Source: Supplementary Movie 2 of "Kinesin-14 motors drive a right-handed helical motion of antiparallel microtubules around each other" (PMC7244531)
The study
The authors use purified components, with no cells, to ask how the Drosophila kinesin-14 motor Ncd moves one microtubule along another in three dimensions. Ncd cross-links microtubules. Long "template" microtubules are either suspended between polymer ridges or fixed along flat glass, and short "transport" microtubules are linked to them.

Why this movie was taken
It is an example of the flat-glass assay, for comparison with suspended templates. The rhodamine-labelled template (white) is held on an unstructured coverslip by anti-rhodamine antibodies; the Atto647n-labelled transport microtubule is cyan. GFP-Ncd is at 4 nM and is not shown; ATP is the fuel. Overlaid lines come from tracking software: red is the averaged template position, blue is the trajectory of the transport microtubule. Single panel, epifluorescence; the printed clock runs from 0 to 283 s. Scale bar 2 µm.

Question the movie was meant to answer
When the template is fixed to a flat surface, how does the transport microtubule's position relative to it, lengthwise and sideways, behave over time?

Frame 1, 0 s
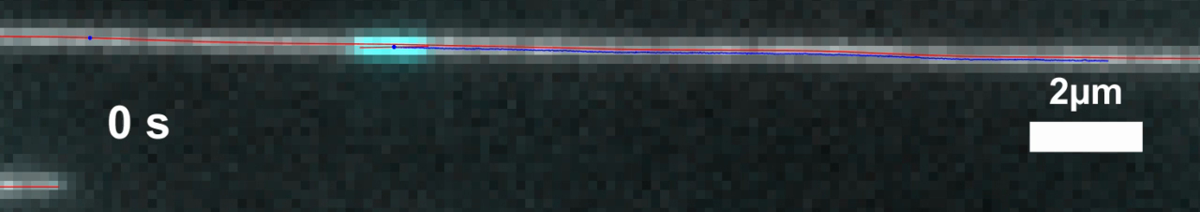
Ncd is a minus-end-directed kinesin-14 dimer. Its C-terminal motor heads step along one microtubule using ATP, while its N-terminal tail holds a second one through a separate, ATP-independent site. Individual Ncd dimers are not processive, so steady sliding needs a team of them in the overlap. From other work, these teams slide antiparallel microtubules apart but tend to hold parallel ones in place, and Ncd also steps sideways, twisting microtubules in gliding assays. That off-axis component could carry a transport microtubule around its template, but here antibodies hold the template against glass, which probably blocks passage underneath. The experiment therefore asks whether forward sliding persists and what sideways displacement remains.

At 0 s the short transport microtubule, roughly 1 µm long, already lies along the template with its axis parallel, as expected if Ncd (not shown) cross-links them. No motion can be judged from one frame. The tracked path, drawn in advance, begins at the transport microtubule and extends about 12–13 µm along the template, staying close to its axis. Over the full 283 s this would average about 45 nm/s. If this is antiparallel sliding, the template's minus end lies in that direction; the polarity itself is unmarked.

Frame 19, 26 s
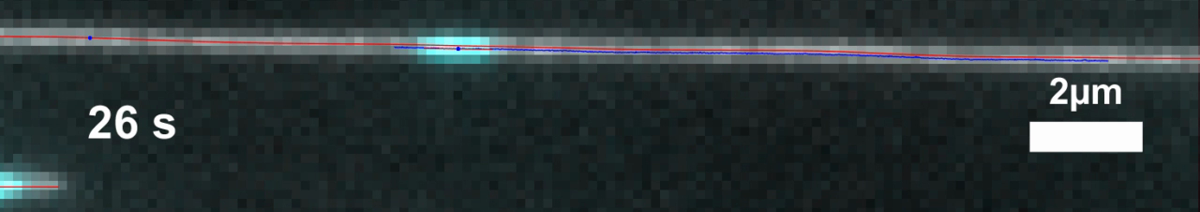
Ncd is sliding the transport microtubule along the fixed template without pausing or reversing. It advances about 1.15 µm in 26 s, roughly 45 nm/s, in near-equal increments. That matches the average predicted from the whole path. Such evenness suggests that enough motors span the overlap for others to keep pulling as each non-processive dimer lets go. Continuous sliding also favours an antiparallel pair: in earlier flat-surface work only antiparallel microtubules slid on Ncd, while parallel ones stayed statically cross-linked (PMC5992172). The template is shown as one unchanging picture, so the movie itself cannot show whether it moves; that it is held rests on the antibody attachment.

Sideways, the tracked path stays on one side of the template axis by about 50 nm, with no crossing. This fits a cross-linked neighbour riding along the template's flank, its rotation probably blocked by the glass, but channel misalignment could produce part of the offset. About 1 µm of travel is also too short to rule out a slow helical path.

From about 17–21 s, a second transport microtubule comes into view on the other template and advances toward its visible end, probably driven the same way.

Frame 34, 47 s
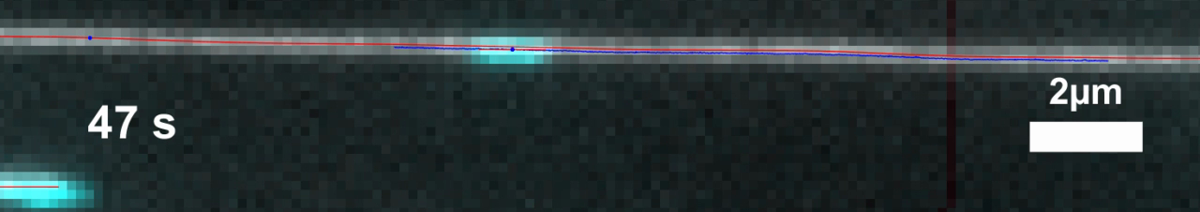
Ncd keeps driving the transport microtubule forward, about 0.97 µm in 21 s or roughly 45 nm/s, close to its earlier rate. Progress is uneven: about 55 nm/s until 37 s, then nearer 35 nm/s, with no stop or reversal. The difference, about 0.2 µm over 10 s, is too large for localization error alone. Its cause is not visible. A changing motor count is a weak candidate, because earlier work found Ncd sliding speed independent of microtubule length and so of motor number (PMC5992172); varying slippage of the diffusive tails or local obstacles on the template are alternatives.

After about 2 µm of total travel, the tracked path still has not crossed the template axis and follows the template's gentle slope, so there is still no sign of rotation around it. The second transport microtubule also appears offset to the same side, which makes channel misalignment a stronger explanation for the offset seen in the raw signal.

That second microtubule reaches its template's end, and from about 40 s its leading tip projects a few hundred nanometres beyond. Motors in the remaining overlap are probably still pushing it. If the pair is antiparallel, its plus end is passing the template's minus end.

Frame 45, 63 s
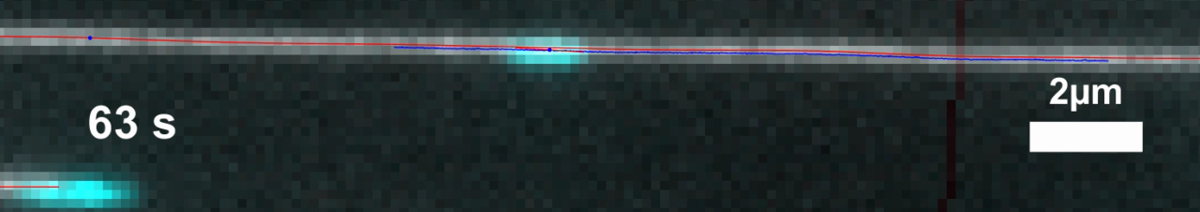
Ncd continues to slide the transport microtubule along the fixed template, about 0.67 µm in 16 s or roughly 43 nm/s, without a visible stop or reversal. The rate again eases, from about 50 nm/s before 54 s to nearer 38 nm/s after, a modest change whose cause is not visible. After about 2.8 µm of travel, the tracked path remains on the same flank. That weakens the case for a short-pitch helical path, though not for a longer one.

The second transport microtubule is more telling. Its leading tip advances another 0.8 µm or so, and by 63 s more than half of its roughly 1.7 µm length projects beyond the template's end, still nearly in line with it. It holds about 50 nm/s as its overlap shrinks, so sliding speed probably depends little on motor number here. That agrees with earlier measurements in which Ncd sliding speed did not vary with microtubule length or motor number (PMC5992172). The motors left in the short overlap apparently still suffice both to tether the microtubule and to push it outward.

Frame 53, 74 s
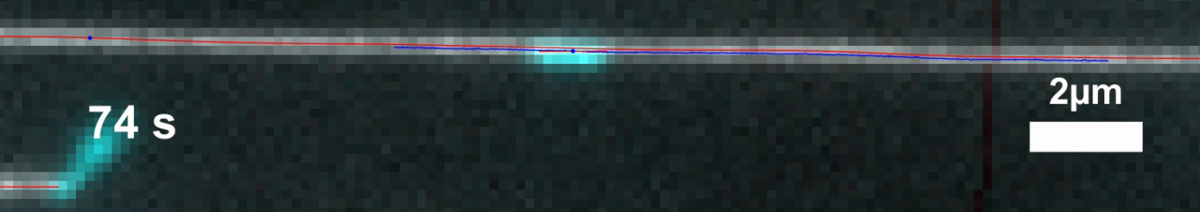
The second transport microtubule has almost run out of overlap, and the Ncd linkage now holds it like a hinge. Ncd keeps pushing it outward at about 50 nm/s, with no obvious slowing, until about 71 s. It then lies roughly in line with the template, its trailing end only a few hundred nanometres or less behind the template tip. By 73 s it has tilted about 20°, and by 74 s it stands at a steep angle of about 50°, with its trailing end still at the template tip. Many cross-links along an overlap would enforce alignment, so probably only one or a few motors remain, clustered at the end. Brownian motion could then supply the swing, since slight dips to the opposite side at 68 and 71 s argue against a steady motor-driven turn. Its dimming may reflect motion blur or tilting out of focus. It has not detached, so tethering outlasts alignment.

On the continuous template, Ncd moves the tracked microtubule another 0.4 µm or so, about 37 nm/s, still aligned and on the same flank. Its longer overlap lets the team both slide it and keep it parallel.

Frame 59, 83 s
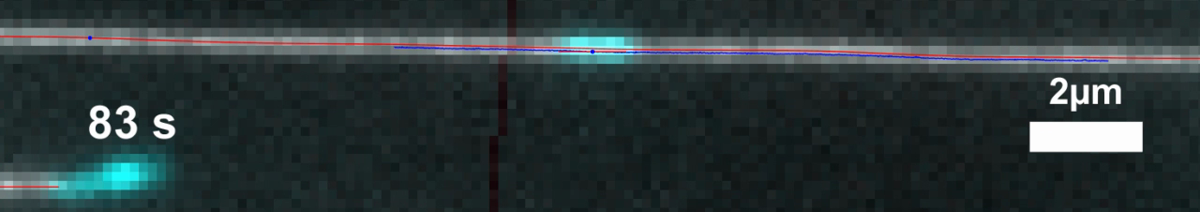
Ncd still holds the second transport microtubule at the template's tip, and the link behaves like a flexible pivot. The free end stays steep until about 77 s, drops to roughly 30° by 78 s and is diffuse at about 20–25° at 80 s. It then swings back up to about 40° at 81 s and lies almost in line again at 83 s. Such reversals favour Brownian swinging over a steady motor-driven turn. Several images are nevertheless crisp. A rod this short swings slowly enough that some short exposures could catch it sharp, and a second link or drag near the glass could slow it further. Dimmer images at 77 and 80 s fit faster motion or out-of-plane tilt.

On the continuous template, the Ncd team slides the tracked microtubule about 0.35 µm further, near 40 nm/s. Its displayed signal jumps about 0.2 µm across the template axis at 83 s, after drifting slowly the other way since about 30 s, while the tracked path keeps its small offset. Short cross-links could not let it move that far sideways, so the jump is a registration shift between the two channels, not a crossing to the other flank.

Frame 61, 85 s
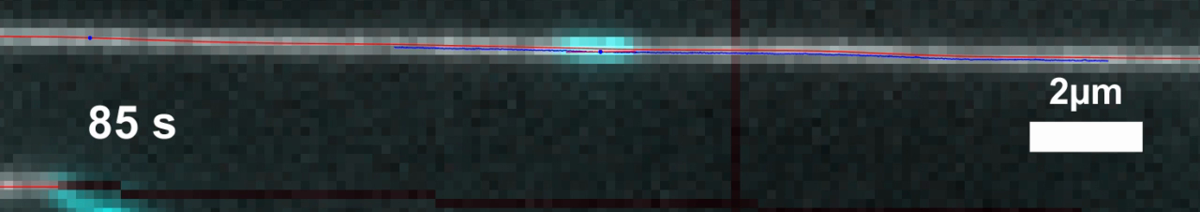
Ncd's remaining link at the template tip lets the second transport microtubule swing to both sides of the axis. Its free end rises to roughly 20–25° on the usual side at 84 s, and by 85 s the microtubule slants across to the opposite side at a similar or steeper angle, its trailing end still at the tip. A swing of about 45° or more between successive images is well within what thermal motion could give a rod this short, so it strengthens the Brownian-pivot reading over a directed turn. The glass evidently does not confine it to one side, though some restraint remains possible. The outer end now leaves the field, so its full angle cannot be read, but it has not visibly detached.

On the continuous template, the Ncd team moves the tracked microtubule another 0.14 µm or so, within the earlier speed range given tracking error. It stays parallel, with no resolvable sideways change, as expected where cross-links span a longer overlap.

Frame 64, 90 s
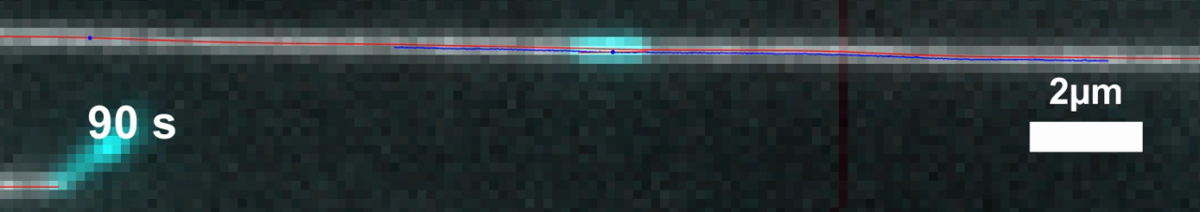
Ncd's remaining link still holds the second transport microtubule by its trailing end at the template tip, and the free end swings back across the axis. At 87 s the microtubule slants roughly 20° to the opposite side with a diffuse halo, as expected if it moves during the exposure. By 88 s it stands about 35° on the usual side, and it keeps nearly that angle at 90 s. A fast flip followed by a pause fits thermal pivoting better than steady motor torque. The outer part is brighter than the inner part at 88–90 s, although swinging about the tip should blur the outer part most. The same difference was already present while this microtubule slid straight outward at 63–71 s, so it probably carries more dye along its outer part, and the brightness is no sign of contact with the glass.

On the continuous template, the Ncd team slides the tracked microtubule about 0.22 µm further, roughly 50 nm/s, with the axis parallel and no sideways step. Its forward motion remains steady without any sign of crossing flanks.

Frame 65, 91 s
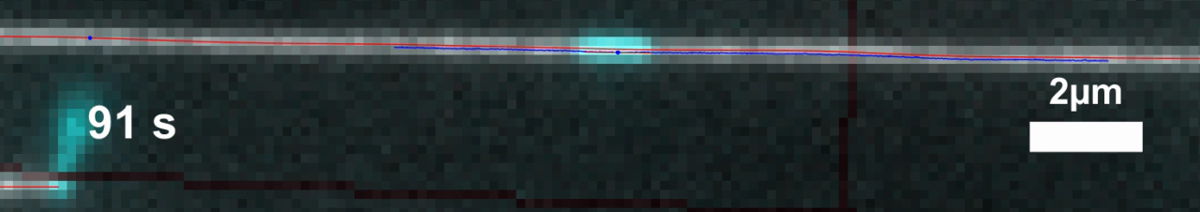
Ncd's remaining link at the template tip still acts as a pivot, and the second transport microtubule swings about 40° further out on the usual side, from roughly 40° to about 80° from the template axis within a second or so. Its trailing end stays at the tip, so the link survives a nearly perpendicular orientation, which a series of cross-links along an overlap would resist. Its visible length is similar, but it is dimmer, especially along the outer part, which remains the brighter end. Motion during the exposure, which spreads the outer part most, or a shift out of focus probably explains the dimming; strong out-of-plane tilt is less likely without clear shortening.

On the continuous template, the tracked microtubule advances by somewhat under 0.1 µm, too small a step to distinguish a faster rate from localization error. It remains parallel, without a sideways step.

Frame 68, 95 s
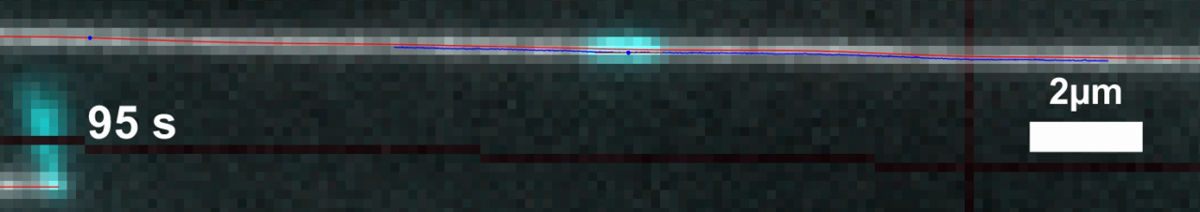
Ncd's remaining link at the template tip now lets the second transport microtubule swing past perpendicular and lean back over its own template. The microtubule is nearly perpendicular and diffuse at 93 s, swings outward to about 60° at 94 s, then reaches roughly 105° at 95 s. Reversals this large, with the trailing end still at the tip, again fit thermal pivoting. The outer part is again the brighter end at both 94 and 95 s despite very different angles, as expected if it simply carries more dye, and at 93 s fast motion or defocus probably smears that difference out. If the pair was antiparallel, this hinge joins two minus ends, where minus-end-directed Ncd could be retained. In spindles, kinesin-14s help focus minus ends into poles.

On the continuous template, the Ncd team moves the tracked microtubule about 0.18 µm further, near 45 nm/s, with no sideways step. Its extended overlap still enforces the alignment that the end link cannot.

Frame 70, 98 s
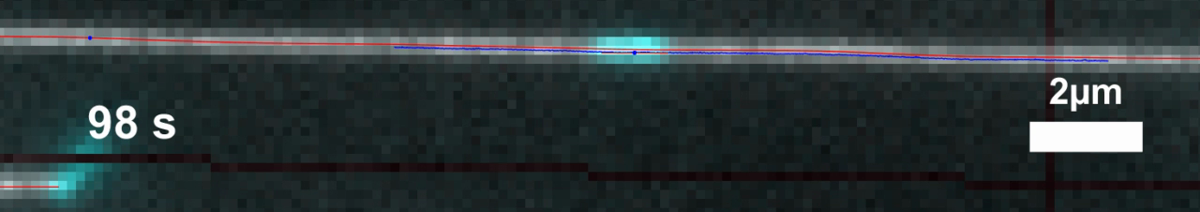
Ncd's remaining link at the template tip keeps hold of the second transport microtubule while its free end flips between very different orientations. From leaning back past perpendicular at 95 s, the microtubule is reduced at 97 s to a bright spot at the tip that runs into the edge of the field. It has probably swung to the opposite side, largely out of view, though standing up away from the glass could also foreshorten it. By 98 s it is back on the usual side at about 50°, fading outward, as expected for a free end that moves during the exposure or lies out of focus. This large excursion and return within about 3 s supports a loose pivot driven by thermal motion, with no lasting glass contact.

On the continuous template, the Ncd team slides the tracked microtubule about 0.11 µm further, near 40 nm/s. After about 4.2 µm in total, its mean speed is still about 43 nm/s, with no flank crossing.

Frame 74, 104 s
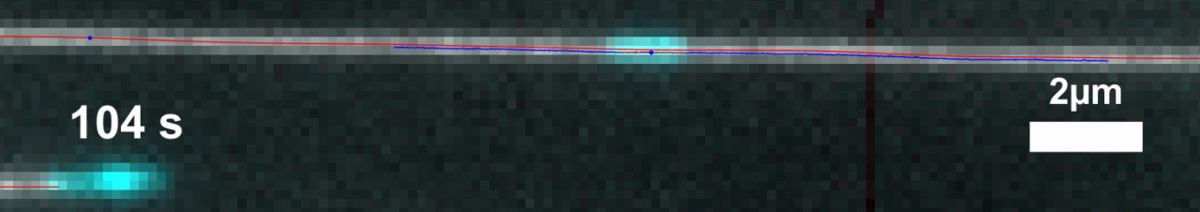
Ncd's remaining link at the template tip still holds the second transport microtubule, which stays pivoted without sliding further or detaching. Its free end drops from about 50° to roughly 25–30° at 100–101 s, rises to about 50° at 103 s, then falls almost into line with the template by 104 s. Passing through alignment does not re-engage it in sliding, because little or no overlap remains for more motors to bridge.

At 104 s the outer part becomes far brighter than the inner part, about as bright as it was at 83 s. Its heavier labelling accounts for the difference along its length, and slower movement in good focus probably accounts for the jump from the dimmer images before it.

On the continuous template, the Ncd team moves the tracked microtubule about 0.3 µm further, near 50 nm/s and within the earlier range. After about 4.6 µm it remains parallel, its small sideways offset unchanged.

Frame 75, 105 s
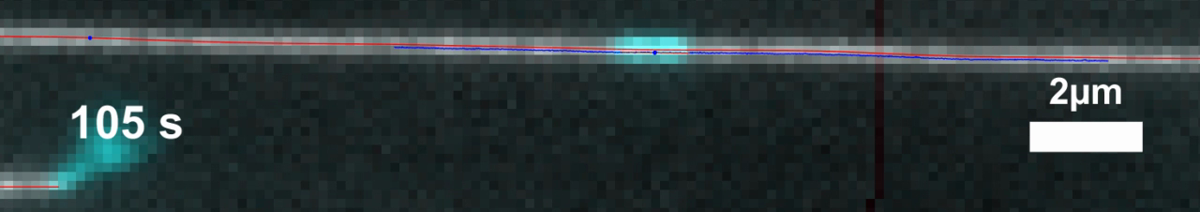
Ncd's remaining link at the template tip fails to hold the second transport microtubule in line, and the free end swings back out on its usual side within a second, from nearly aligned to roughly 35–40°. The trailing end stays at the tip, so alignment at 104 s was a passing orientation in a thermal swing, not re-zippering by new cross-links.

The signal is now dimmer and widens away from the tip, as expected for a rod pivoting during the exposure, because its outer part sweeps the greatest distance; defocus from out-of-plane tilt could add to this. Uneven labelling may still explain why the outer part outshines the inner part, but it cannot explain so abrupt a drop in peak brightness. The microtubule was therefore probably slower or better focused at 104 s, and any glass contact then was brief.

On the continuous template, the tracked microtubule advances about 0.06 µm, consistent with steady sliding but near localization error, and stays parallel with no sideways step.

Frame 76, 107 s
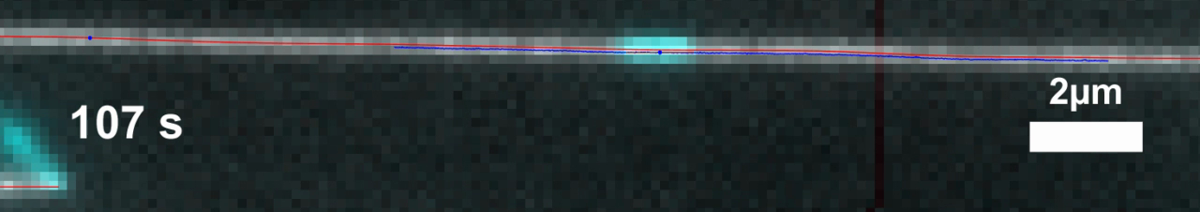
Ncd's remaining link at the template tip now lets the second transport microtubule fold back over its own template. Its free end swings from about 40° to roughly 130° from the outward axis in one to two seconds, while its trailing end stays at the tip. This is its furthest backward lean so far, beyond the 105° at 95 s, so the link tolerates almost any angle. The microtubule is better defined than at 105 s, suggesting slower movement during this exposure. A large jump followed by a brief pause again fits thermal pivoting.

If the pair slid antiparallel, folding fully back would bring the microtubules into parallel contact. From other work, Ncd tends to hold parallel pairs without net sliding, so new cross-links could then lock it down. The gap is still about 50°, and no zippering is visible.

On the continuous template, the Ncd team advances the tracked microtubule by just under 0.1 µm, within its earlier speed range given tracking error, still parallel and without a sideways step.

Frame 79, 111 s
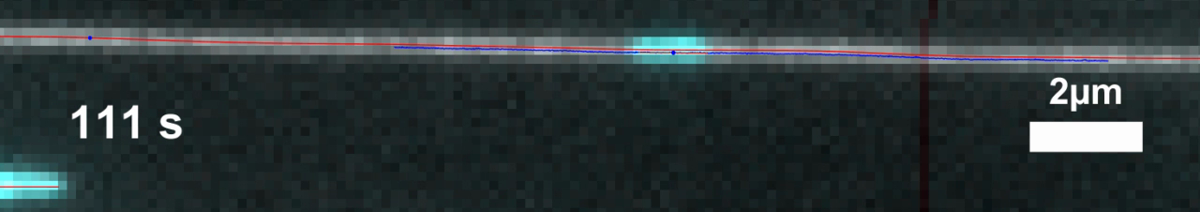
Ncd now appears to re-bind the second transport microtubule along its length, ending the free pivoting. Between 107 and 108 s it completes the backward fold onto its own template, and its visible inner half, about 1 µm, then stays aligned, sharp and steady through 111 s; the outer half lies beyond the field. The signal is weakest at the template tip and rises inward, matching the dimmer trailing part seen earlier, so this is the same microtubule, still held by its trailing end. Earlier passes through alignment, when it pointed outward, lasted only about a second. Folded back, it lies over the template again, so many dimers can bridge the pair. Thermal swinging probably brought it into contact, and new cross-links captured it.

Folding reverses relative polarity, so an originally antiparallel pair would now be parallel, the arrangement Ncd holds static in earlier work (PMC5992172). The absence of sliding fits that, although about 3 s is too short to exclude slow sliding, and sticking to the glass would look the same.

On the continuous template, the Ncd team moves the tracked microtubule about 0.24 µm further, near 55 nm/s, at the fast end of its range, with the tracked path on the same flank.

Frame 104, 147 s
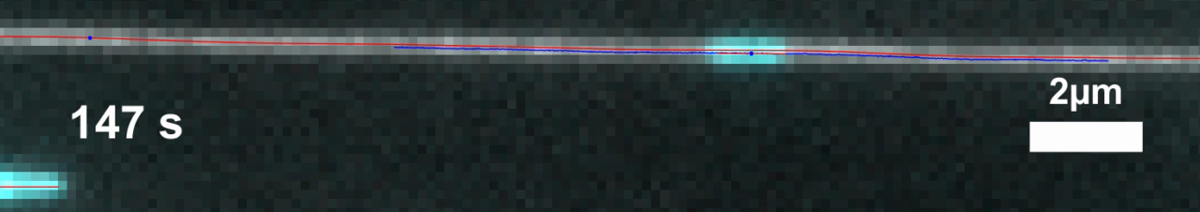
Ncd now shows two behaviours side by side: it locks one microtubule pair and slides the other. The second transport microtubule, folded back over its template, stays aligned and sharp for the whole 36 s, its end at the template tip within about one camera pixel. At the earlier sliding speed it would have travelled about 1.5 µm, so the slow sliding I could not exclude at 111 s is now limited to a few nanometres per second. This strengthens the reading that folding made the pair parallel, so opposing motor forces cancel while cross-links hold; sticking to the glass remains possible.

On the continuous template, the Ncd team moves the tracked microtubule about 1.4 µm further, near 38 nm/s, in even increments without pause. After about 6.3 µm, its path still keeps the same small sideways offset, arguing against anything but a long-pitch helix. The brief tilt of its fitted axis at 141 s is gone by 147 s, so probably a fitting error.

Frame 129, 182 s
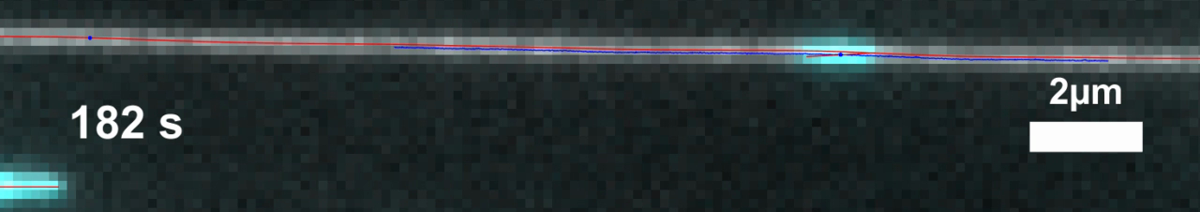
Ncd keeps sliding the tracked microtubule along the fixed template, about 1.6 µm in 35 s or 45 nm/s, without a stop or reversal. The rate dips to about 30 nm/s around 165–171 s and recovers to about 50 nm/s by 182 s, a change larger than tracking error. Its cause is not visible; local obstacles on the template or varying slippage of Ncd's diffusive tails could contribute.

After about 8 µm, the tracked path still follows the same flank. On a suspended template in the companion movie (Supplementary Movie 1), the same motor swings a transport microtubule from side to side about every 1.3 µm, so about six turns could have fitted here. The glass is therefore probably blocking orbiting, rather than the motors lacking sideways force; the microtubule could still spin about its own axis, which this label would not reveal. Its fitted axis tilts briefly at 158 s and slightly again by 182 s without a matching tilt in its signal, so this is probably fitting error.

The folded-back microtubule remains stationary, now for about 70 s, limiting any sliding to roughly 2 nm/s or less. Parallel locking still fits, but so does glass attachment.

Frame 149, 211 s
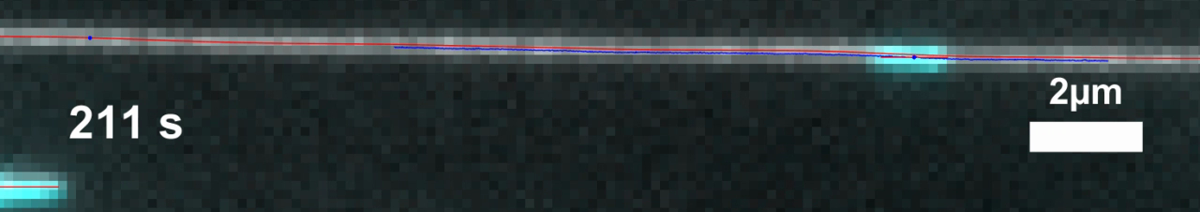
Ncd keeps sliding the tracked microtubule along the fixed template, about 1.3 µm in 29 s or 46 nm/s, but with uneven speed. The microtubule moves near 55 nm/s until 192 s, slows to about 35 nm/s between 197 and 207 s, then seems to recover. Over 10 s, those two speeds differ by about 0.2 µm, well above tracking error, so the variation is real. Antibodies or lattice defects impeding motors locally could cause it, as could varying slippage of Ncd's tails. Turnover in the number of engaged motors is a weaker candidate, because earlier work found Ncd sliding speed independent of motor number (PMC5992172). The microtubule never stops or reverses.

After about 9.4 µm, it still follows the template's gentle slope about 50 nm to the same side, again without crossing. Its fitted axis is realigned by 187 s, supporting fitting error as the cause of the tilt at 182 s.

The folded-back microtubule has now held its position for about 100 s, limiting sliding to below about 2 nm/s. This still cannot distinguish parallel locking from attachment to the glass.

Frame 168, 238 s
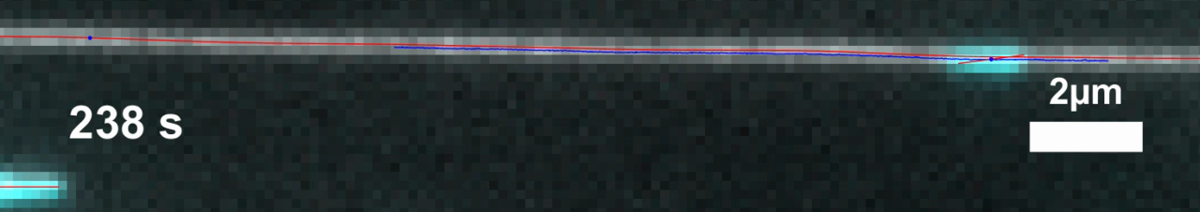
Ncd slides the tracked microtubule along the fixed template somewhat faster again, about 1.4 µm in 27 s or 51 nm/s. This confirms the recovery suspected at 211 s, so whatever slowed it near 200 s was temporary or local. Speed varies from about 40 to 65 nm/s without a stop or reversal, a variation whose cause the movie does not show.

After about 10.8 µm, its mean speed is still about 45 nm/s, and it remains about 50 nm to the same side of the template axis, with no crossing. Steady forward stepping without orbiting again fits glass blocking the way around.

Its fitted axis tilts several degrees at 234 and 238 s, but its signal stays elongated along the template. A true tilt of that size would carry its ends nearly 0.1 µm to opposite sides, farther than short Ncd cross-links should allow, so fitting error remains likelier.

The folded-back microtubule has not moved for about 130 s, still either locked in parallel or stuck to glass.

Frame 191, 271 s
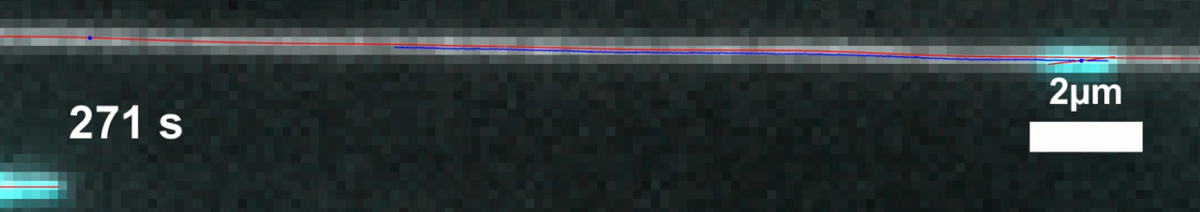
Ncd slides the tracked microtubule about 1.6 µm further along the fixed template in 33 s, near 49 nm/s. Speed eases from about 55 nm/s until 249 s to nearer 47 nm/s afterward, without a stop or reversal, a small change that needs no special cause. After about 12.4 µm the mean is still 45–46 nm/s, so there is no sign of ATP running low or motors failing.

The microtubule stays roughly 50 nm to the same side of the template axis. That is about the centre-to-centre spacing expected for two 25 nm microtubules joined side by side by short motors, although channel misalignment could still contribute. A steady offset, rather than a swing between sides, again suggests that the glass blocks orbiting.

The fitted axis switches between aligned and tilted while the signal stays parallel, further supporting fitting error.

The folded-back microtubule has held still for about 160 s, limiting any sliding to roughly 1 nm/s or less.

